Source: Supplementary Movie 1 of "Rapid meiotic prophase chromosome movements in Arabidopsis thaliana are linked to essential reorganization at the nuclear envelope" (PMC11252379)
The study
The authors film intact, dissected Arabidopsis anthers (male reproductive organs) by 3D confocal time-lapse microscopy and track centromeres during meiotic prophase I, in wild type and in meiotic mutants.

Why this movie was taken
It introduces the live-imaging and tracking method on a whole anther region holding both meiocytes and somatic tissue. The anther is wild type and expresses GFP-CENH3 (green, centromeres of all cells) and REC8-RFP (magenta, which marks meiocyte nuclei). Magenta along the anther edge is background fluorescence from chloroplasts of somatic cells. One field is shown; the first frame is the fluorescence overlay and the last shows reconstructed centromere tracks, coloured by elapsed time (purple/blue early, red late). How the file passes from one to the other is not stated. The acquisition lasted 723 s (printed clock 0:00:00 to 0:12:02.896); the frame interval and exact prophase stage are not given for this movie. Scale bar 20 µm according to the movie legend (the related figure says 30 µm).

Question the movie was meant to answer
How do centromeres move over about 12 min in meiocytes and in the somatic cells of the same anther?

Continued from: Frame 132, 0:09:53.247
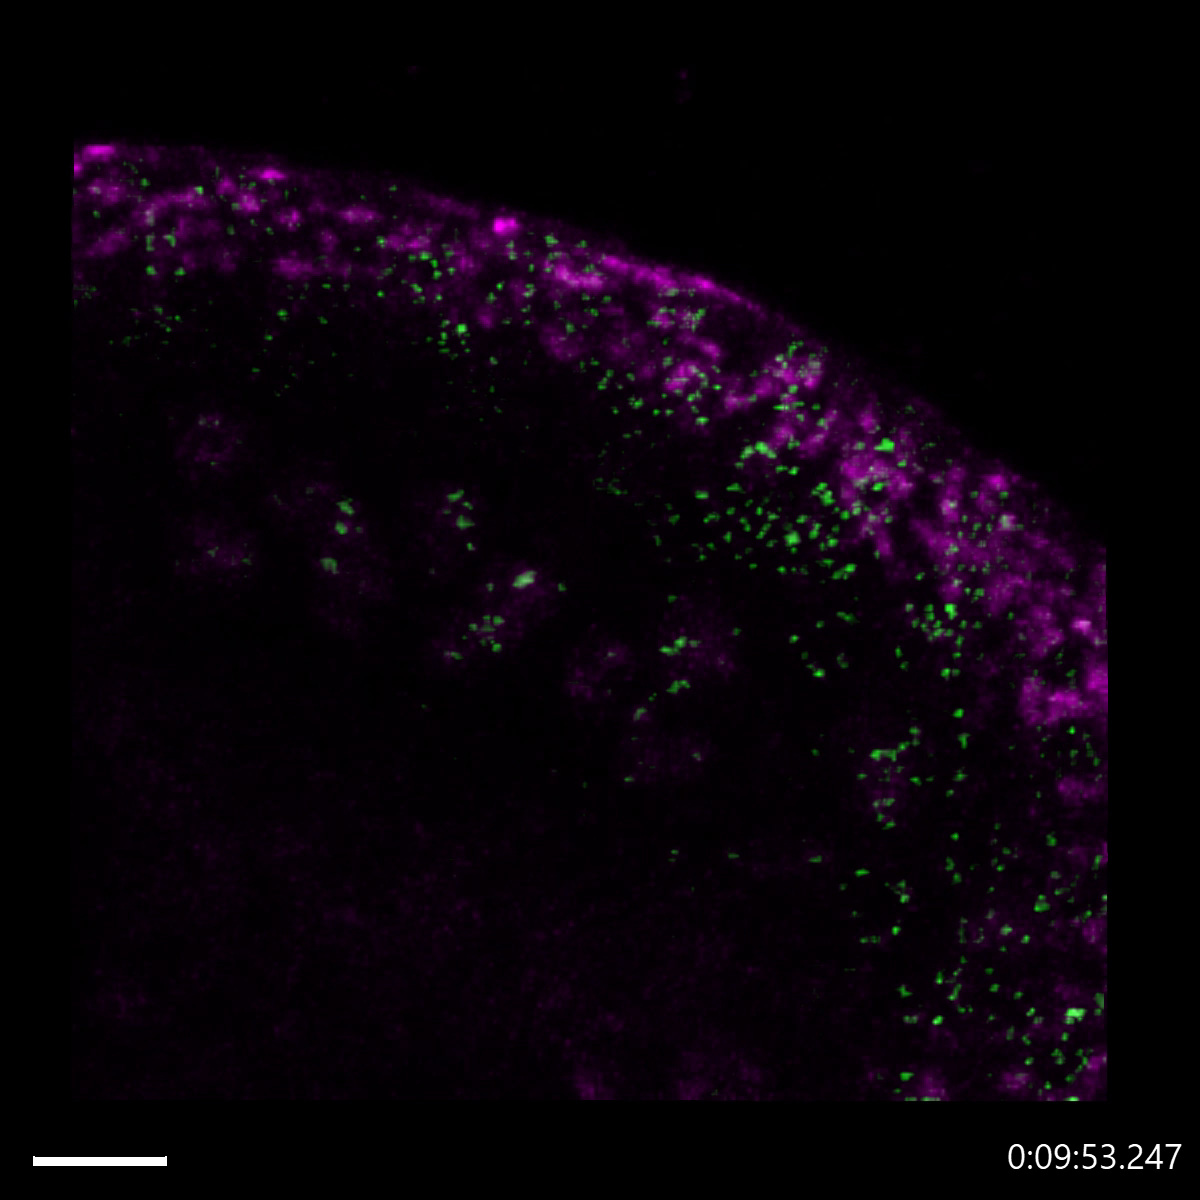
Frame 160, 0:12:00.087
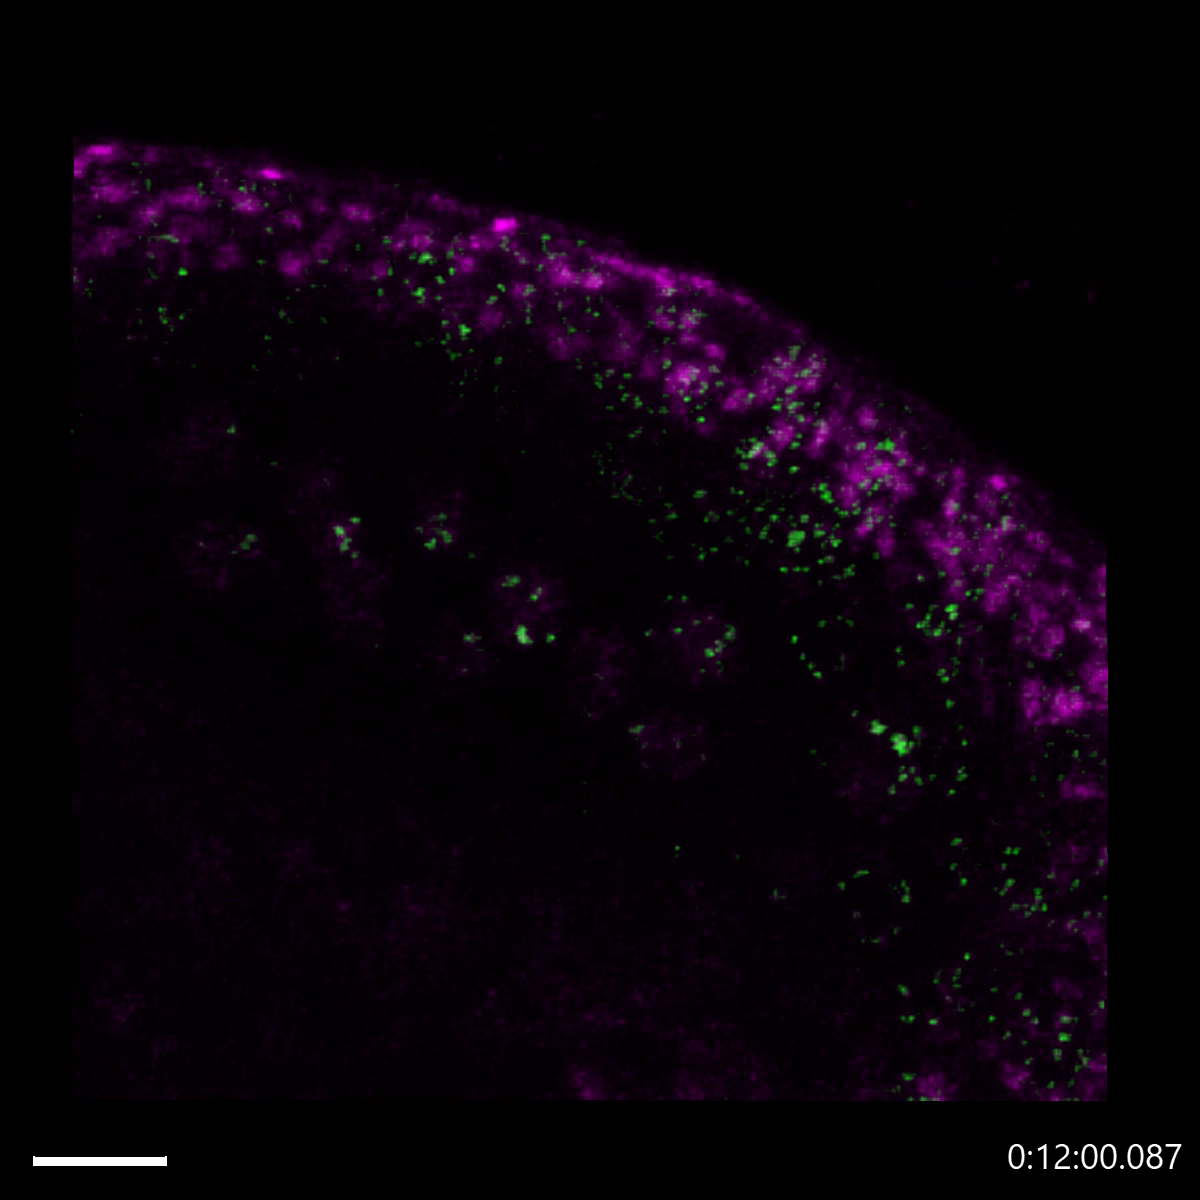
The meiocytes keep redistributing their centromeres to the end of the recording, so this nuclear stirring lasts at least 12 min. In the nucleus at the middle of the group, the brightest CENH3 cluster, if the same one throughout, travels around the nuclear edge to the opposite side. Its net shift is about 4 or 8 µm (10 or 20 µm bar), and it averages roughly 0.05 or 0.1 µm/s along the path. It pauses for about 10 s near the end and then moves on, so its runs start and stop. The curved route fits a cluster pulled along the envelope, though nuclear rotation could add to it. REC8 there now looks rounder, with a dimmer patch beside it, so the "elongated nucleus" may have been two neighbours, weakening my earlier inference from regrouping foci.

Beside the side wall, the meiocyte gathers its foci into a bright patch again by about 11:20, so these associations appear reversible. The upper of the adjacent meiocytes shifts its foci from a row to its wall-facing flank.

Somatic nuclei largely retain their patterns, so the large displacements remain confined to meiocytes.

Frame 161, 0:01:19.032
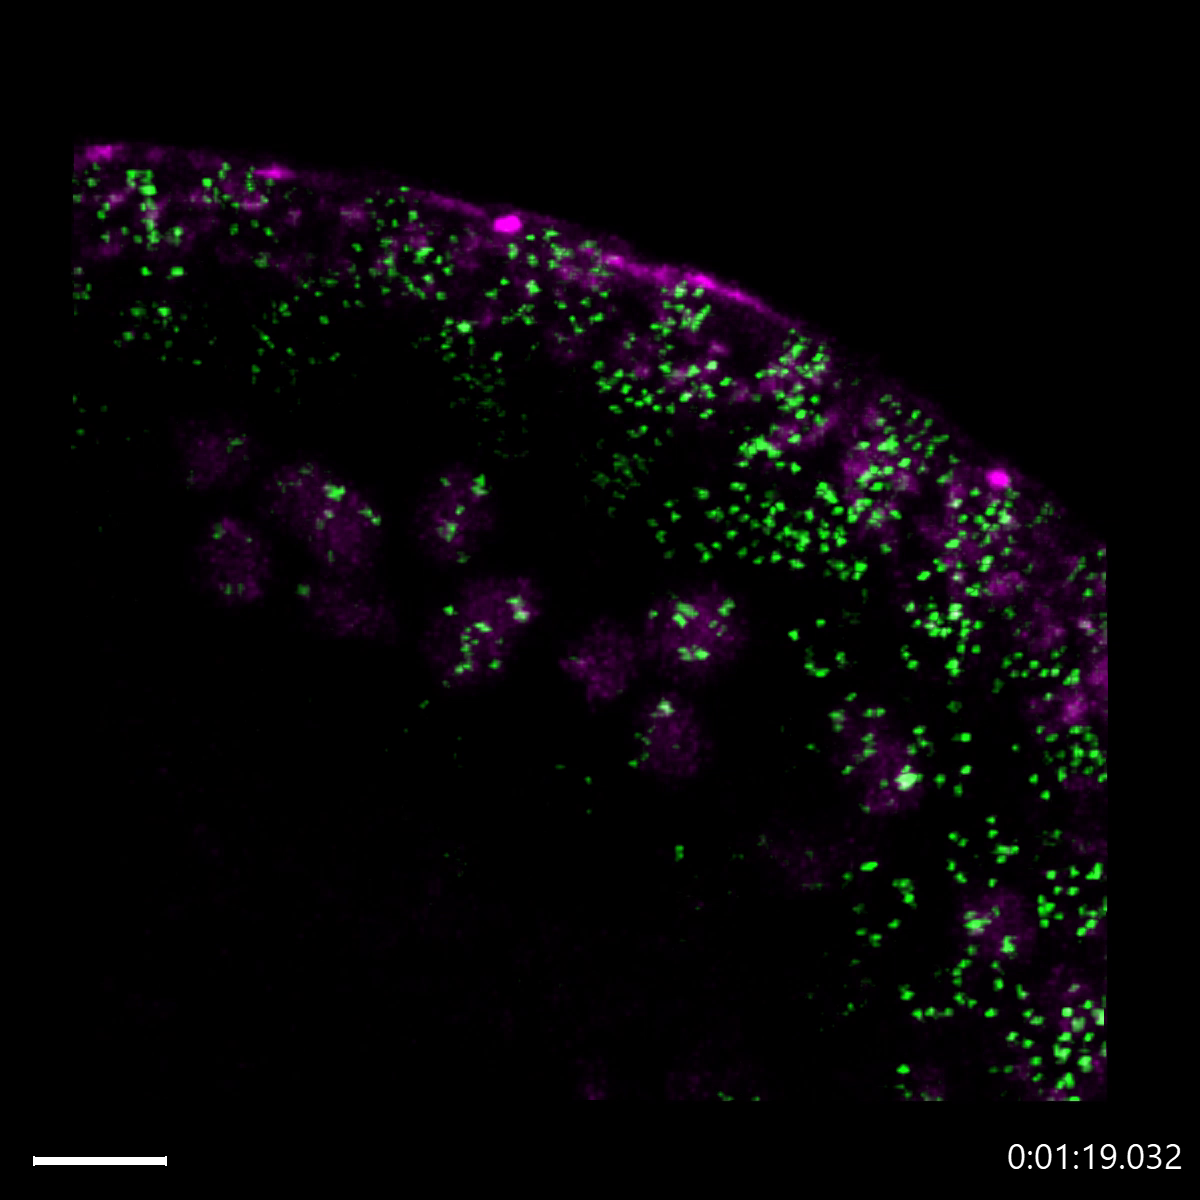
The anther has not reversed its behaviour. The clock returns to 1:19, so this is a replay, and the real order runs from this early state to the one at 12 min. Over those nearly 11 min the meiocytes redistribute centromeres within nuclei that stay roughly in place. In the upper of the adjacent meiocytes, CENH3 foci go from groups near opposite edges to mainly the wall-facing flank, and beside the side wall the brightest patch moves from the lower, wall-facing edge toward the upper one. Somatic nuclei broadly keep their groups and rings of foci. Endpoints alone give net change, not the path.

The REC8 region at the middle of the group already appears two-lobed here, supporting overlapping neighbours over one elongated nucleus.

REC8-RFP and somatic CENH3 are both stronger here relative to wall autofluorescence, so gradual bleaching accounts for their long-term fading, with focal drift a possible contributor. The abrupt flicker is separate, because empty background jumped with it. Neither cohesin nor CENH3 loss need be invoked.

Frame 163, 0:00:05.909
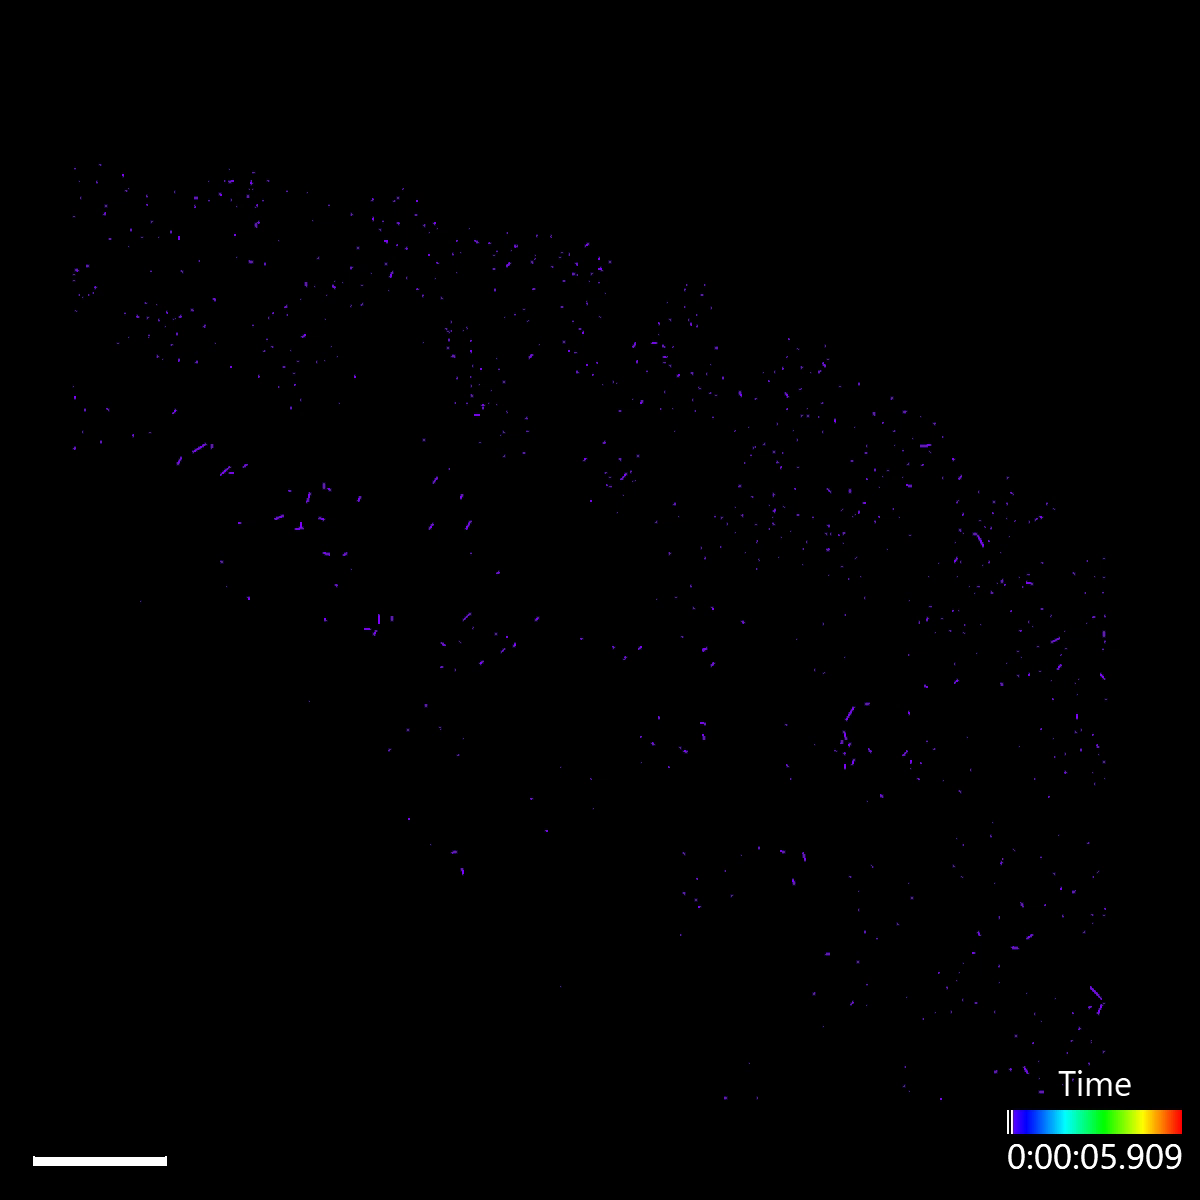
Within the first 6 s of the recording, meiocyte centromeres are already moving farther than most somatic ones. The view is now of reconstructed CENH3 tracks with the clock restarted, so this is the same anther measured afresh, not new behaviour. REC8 is no longer displayed, so I assign cells by position. Wall centromeres have mostly left dots, whereas many in the meiocyte region have left short dashes, often about 0.5 or 1 µm (10 or 20 µm bar). Beside the side wall, one path is about two and a half times as long. With about 3.6 s between time points, only one or two steps have been drawn, so speeds of roughly 0.1 to 0.4 µm/s are rough.

Dashes within a nucleus point in different directions, and some foci there barely move, which supports separate pulling on centromeres over simple drift. The meiocytes at the outer end of the group also have clear dashes, so the motion is widespread.

A few long wall tracks break the pattern; the tracker may have joined neighbouring foci there, an error that could also lengthen some meiocyte paths. Six seconds cannot show whether runs persist or reverse.

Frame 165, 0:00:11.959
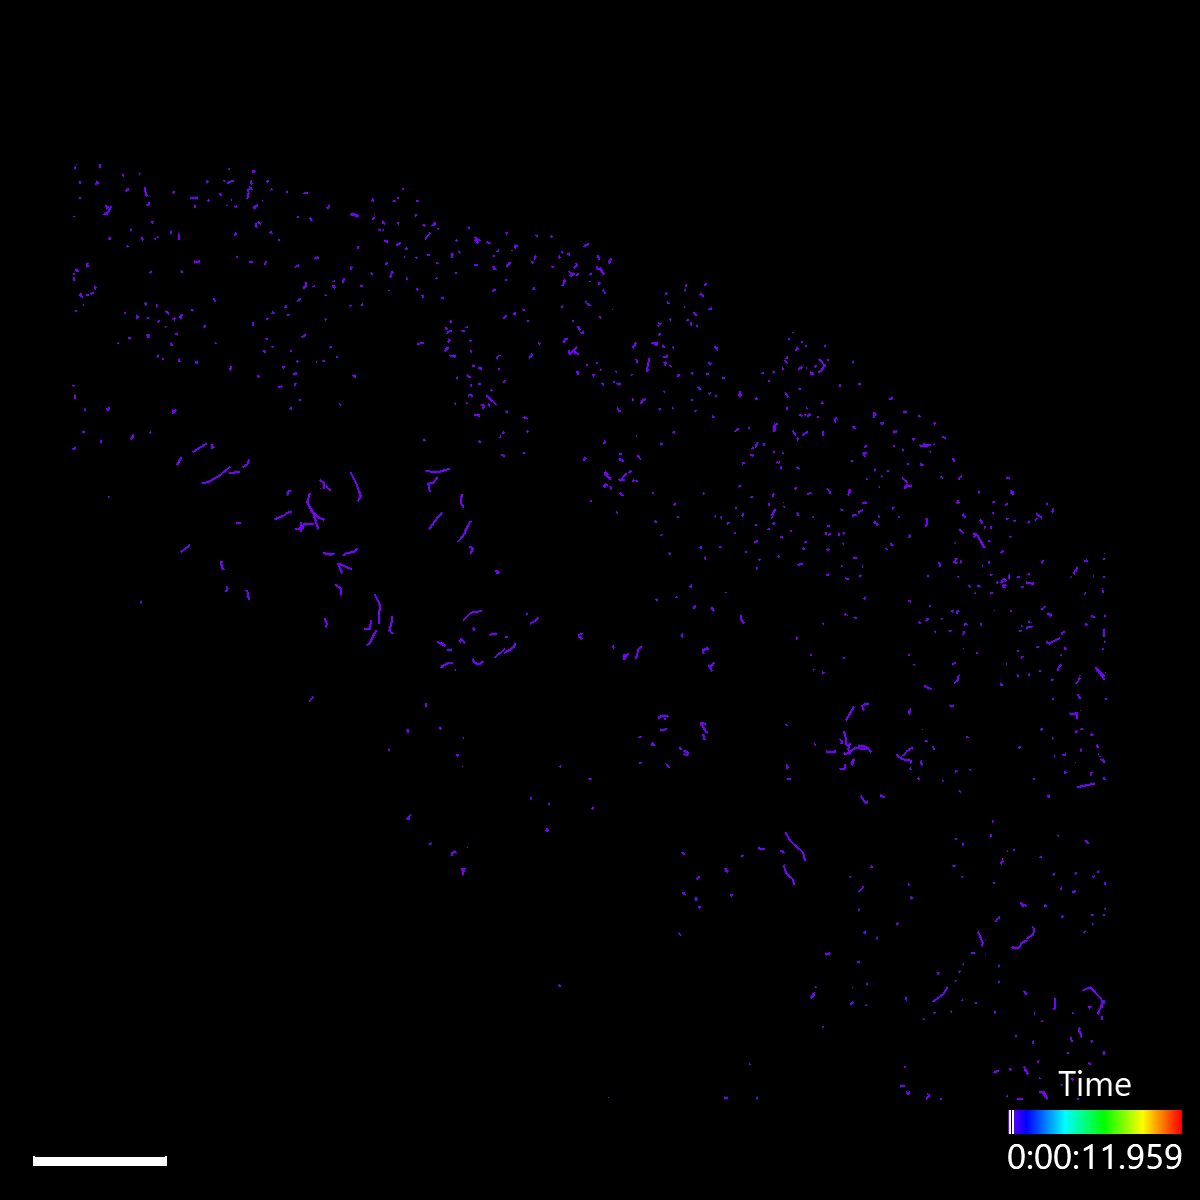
The meiocytes sustain their centromere runs, which mostly lengthen smoothly instead of jittering. Near the outer end of the group, one CENH3 path grows steadily to about four times its first length by 12 s, roughly 0.17 or 0.35 µm/s overall (10 or 20 µm bar). The slower cluster speed from the overlays, about a third of this, therefore does not capture the fastest runs.

In one presumed meiocyte nucleus there, foci on one side move opposite to those on the other. In the nucleus just inward, several paths curve around the rim in a shared sense. Both patterns fit a partial turn of the nucleus, probably from force at the envelope, so rotation may contribute more than I had stressed. Other nuclei have crossed or unequal paths, suggesting individual pulling as well.

Beside the side wall, the early long path barely lengthens while neighbouring foci move off sideways, so runs start and stop separately. Most wall centromeres still make only dots or tiny dashes, widening the contrast; a few long wall tracks may be linking errors.

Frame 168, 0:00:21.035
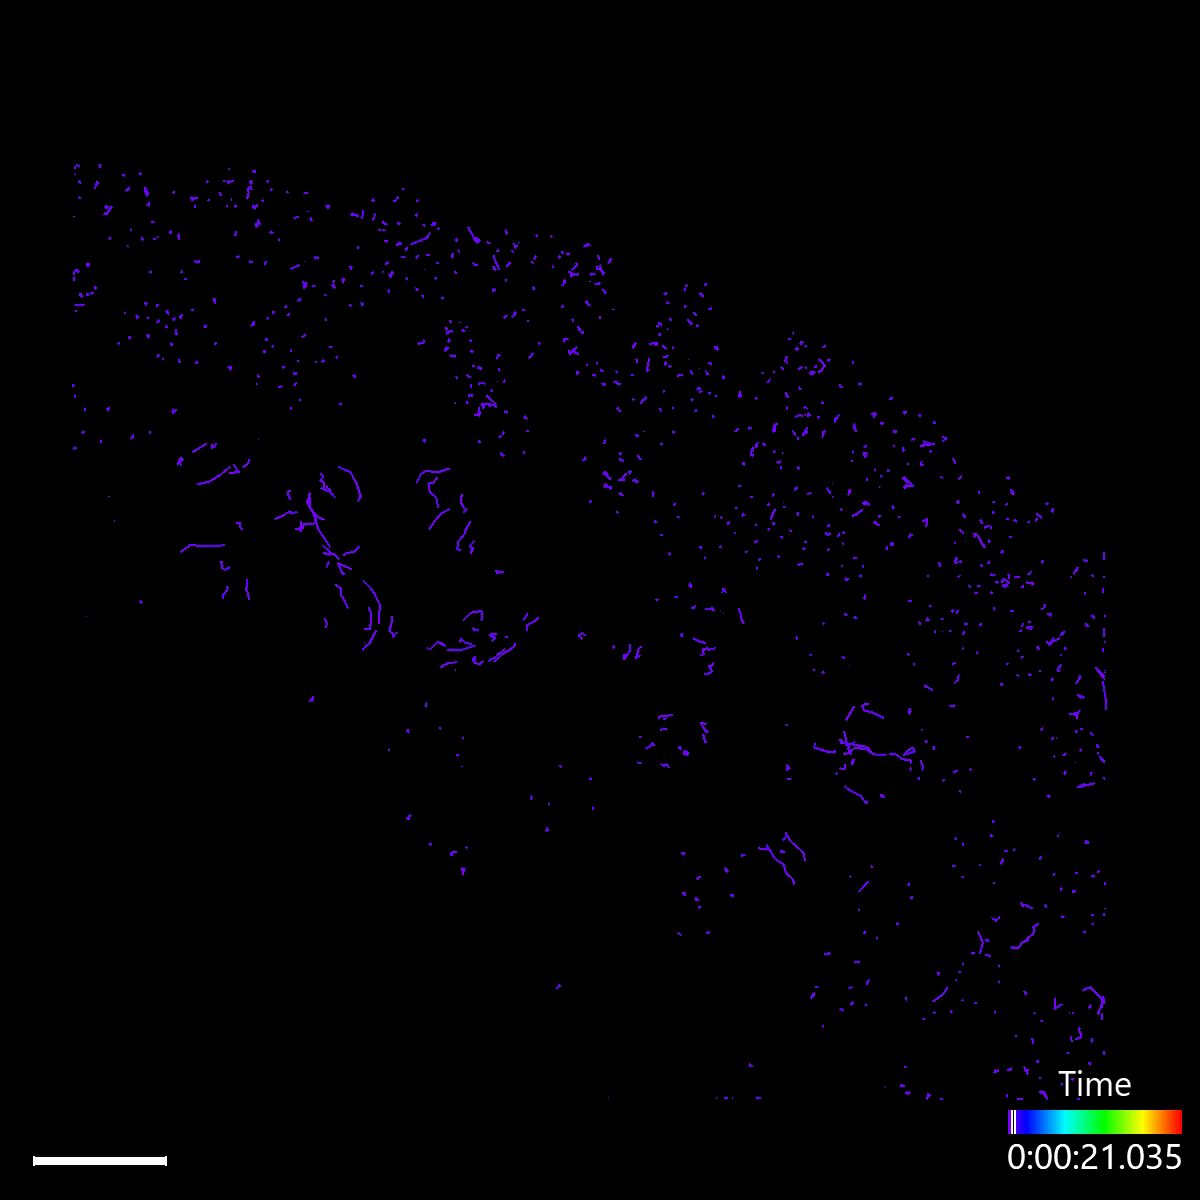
The meiocytes carry their centromere runs past 20 s, and some now look like partial turns of the whole nucleus. In two neighbouring nuclei near the outer end of the group, foci on one flank advance while foci on the opposite flank move the other way along the rim, each by roughly a sixth to a third of a nuclear width in these 9 s (about 0.1 to 0.2 µm/s with a 10 µm bar, twice that with 20 µm). Forces on the nuclear envelope could produce such turning, although tracks alone do not reveal their source.

Rotation is not the whole account. In a small nucleus below the meiocyte beside the side wall, one CENH3 path nearly stops while its neighbour adds more than a third of a nuclear width, and the next nucleus inward has mixed directions. Individual pulling therefore probably adds to turning. The longest new paths, including one running toward the side wall, may join two separate foci.

Most wall centromeres remain nearly stationary, so shared tissue drift still cannot explain the runs.

